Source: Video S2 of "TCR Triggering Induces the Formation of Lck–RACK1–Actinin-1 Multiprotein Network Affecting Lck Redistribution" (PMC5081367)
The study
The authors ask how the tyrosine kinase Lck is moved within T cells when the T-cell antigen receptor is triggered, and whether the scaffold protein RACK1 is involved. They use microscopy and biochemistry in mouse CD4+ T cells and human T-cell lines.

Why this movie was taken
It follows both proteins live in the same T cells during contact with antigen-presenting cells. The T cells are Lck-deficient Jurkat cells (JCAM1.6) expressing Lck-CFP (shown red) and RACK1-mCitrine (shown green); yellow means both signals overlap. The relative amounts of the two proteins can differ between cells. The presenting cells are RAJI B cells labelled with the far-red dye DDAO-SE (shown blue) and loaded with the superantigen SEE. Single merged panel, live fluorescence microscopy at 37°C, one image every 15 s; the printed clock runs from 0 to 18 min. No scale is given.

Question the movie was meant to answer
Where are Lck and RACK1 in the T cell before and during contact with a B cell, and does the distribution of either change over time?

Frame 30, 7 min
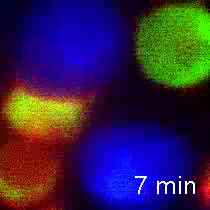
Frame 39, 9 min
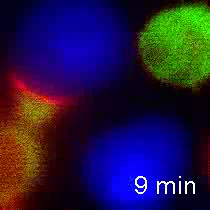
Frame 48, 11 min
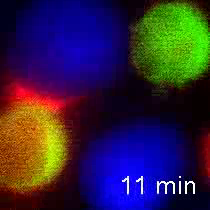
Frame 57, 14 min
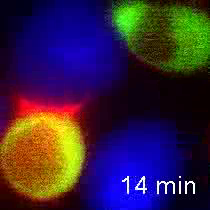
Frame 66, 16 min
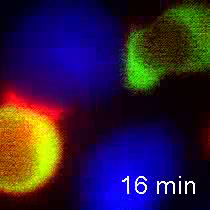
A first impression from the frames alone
Lck at the contact seems to build up in a second phase, after most RACK1 has left. Seen: after the joint wedge fades to a neck (frames 39-44), the Lck arc does not merely persist. It thickens and brightens into a cap by frames 50-54 while RACK1 there stays very low. Inference: if total Lck in the cap rises, later delivery or trapping of Lck needs no bulk RACK1. RACK1 could then matter only for the first wave, or not at all. Membrane folding, tilt of the interface or refocusing could also thicken the cap without adding Lck.

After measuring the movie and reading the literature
Lck cap brightens, but delivery is not shown
In one T cell the Lck signal at the contact thickens and brightens after the scaffold RACK1 has left, but the cell body moves into focus and brightens at the same time, so the movie cannot show that more Lck arrived.

The decisive tests cannot be run here: no depth stack, no membrane dye, no bleaching, no RACK1 removal, and only 1 of 2 T cells has enough visible Lck. Video S1 has no Lck channel.

What is seen is real. Lck and RACK1 first gather together at the contact. RACK1 withdraws over 6-9 min and leaves a thin Lck arc. From frame 40 to 54 red along the interface climbs from 127 to 180 while green stays at 7-17, against about 100 early on. The red-only zone widens from 9 to 17-18 pixels by frames 44-48, then 13-15. Red mainly regains its level at 1-2 min. About four fifths of the rise is over by frame 47; summed red does not grow after frames 46-48.

Whether more Lck arrived is another matter. In the same minutes the T-cell body comes into view and focus. Its red rises from 145 to 194 and its RACK1 also rises, while the second T cell stays flat. From frames 40-42 to 50-54, cap divided by body goes from 0.99 to 0.90 by means and from 0.92 to 0.94 by background-subtracted medians. The interface also straightens. I therefore favour focus and geometry, at about 55%.

The evidence is mixed, however. The cap lags the body: at frame 43 the body has made 56% of its rise and the cap 13%. Starting from frames 43-44 every cap/body ratio rises, from 8% by means to 0.72-0.94 by medians and 0.92-1.43 for the brighter quarter of the cap. Haze-subtracted red rises too, and 7-15% of cap pixels are clipped after frame 45. The arc already looked sharp before it thickened, and its outer edge did not blur afterwards, so defocus or tilt is inferred. Late delivery stays at about 25%, membrane folding or vesicles in the gap at about 20%.

The source paper already reports Lck staying 7-8 min after RACK1 leaves, and Figure 3D pictures the late cap. In Figure 3E, 20 cells show Lck rising to 10 min and then not increasing, which argues against a general second phase but has no point between 10 and 15 min. Recycling routes that bring Lck to synapses are established. What remains is a brightening measured in one cell, with its cause untested.

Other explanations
1. Late delivery or trapping of Lck without bulk RACK1 (about 25%). For: cap lags the body, ratio rises after frames 43-44, brighter quarter of the cap rises over the whole window, haze-subtracted sum rises, clipping hides the top. An endosomal route for Lck is established. Against: most ratios are flat or lower over the whole window; summed red stops rising at frames 46-48; the population index does not rise after 10 min. Untested: any source of Lck.
2. Ruffled or folded membrane, or Lck vesicles gathering in the gap as the body closes on the contact (about 20%). For: the cap is roughly 2 micrometres deep (my estimate from the Figure 3D bar), and thickening coincides with loss of the neck between arc and body. Against or untested: no membrane marker; a tilted sheet could look the same.
3. Exposure or display change: rejected, second T cell flat through frame 55.
4. Red only unmasked by loss of green: explains the hue, not the rise in the red channel itself.
5. Body haze alone: rejected as the whole cause, as cap red stays about 100 levels above haze at equal distance on the free side.

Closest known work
Nearest: PMC5081367 (source, opened): same cells and event, Lck left in the synapse after RACK1 withdraws, thick late cap pictured in Figure 3D, no late rise plotted. Left as new: only the measured brightening and thickening of the cap in one cell, cause unknown.
PMC6616304 (review, opened): a recycling pool of Lck is delivered to the synapse with UNC119, MAL, CD222 and FIP3; RACK1 is not named in that passage. It does not time Lck against RACK1 there.
PMC2075162 (opened by search terms): Lck-GFP at anti-CD3 surfaces at 5 min, contact section divided by all sections of the same cell, the normalisation missing here; no time course.
Abstract openings only, not opened: PMC11735834 (UNC119 moves LCK to the synapse), PMC3936284 (flattening of synaptic membranes and Lck clustering need Zap70 activity); PMC8583858 (two-phase synapse accumulation of Orai1).

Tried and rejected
Excess of the peak over the signal 22-28 px deeper: 714 at frame 39, 920 at 41, 273 at 54; the baseline samples an empty neck early and the body later, so it is not evidence of Lck loss. Circle fit to the body: radius jumped between 37 and 58 px; replaced by a mask with haze matched by distance. Fixed nuclear window: not tracked, superseded by a check. Blue-edge width as a tilt measure: no trend. Global exposure change: rejected. My first submission called the delivery reading not supported at 15%; the added check shows the answer depends on the starting frames and on how the cap is summarised, so I narrowed it to cannot tell. A primary FIP3-Lck paper was searched for and not found.

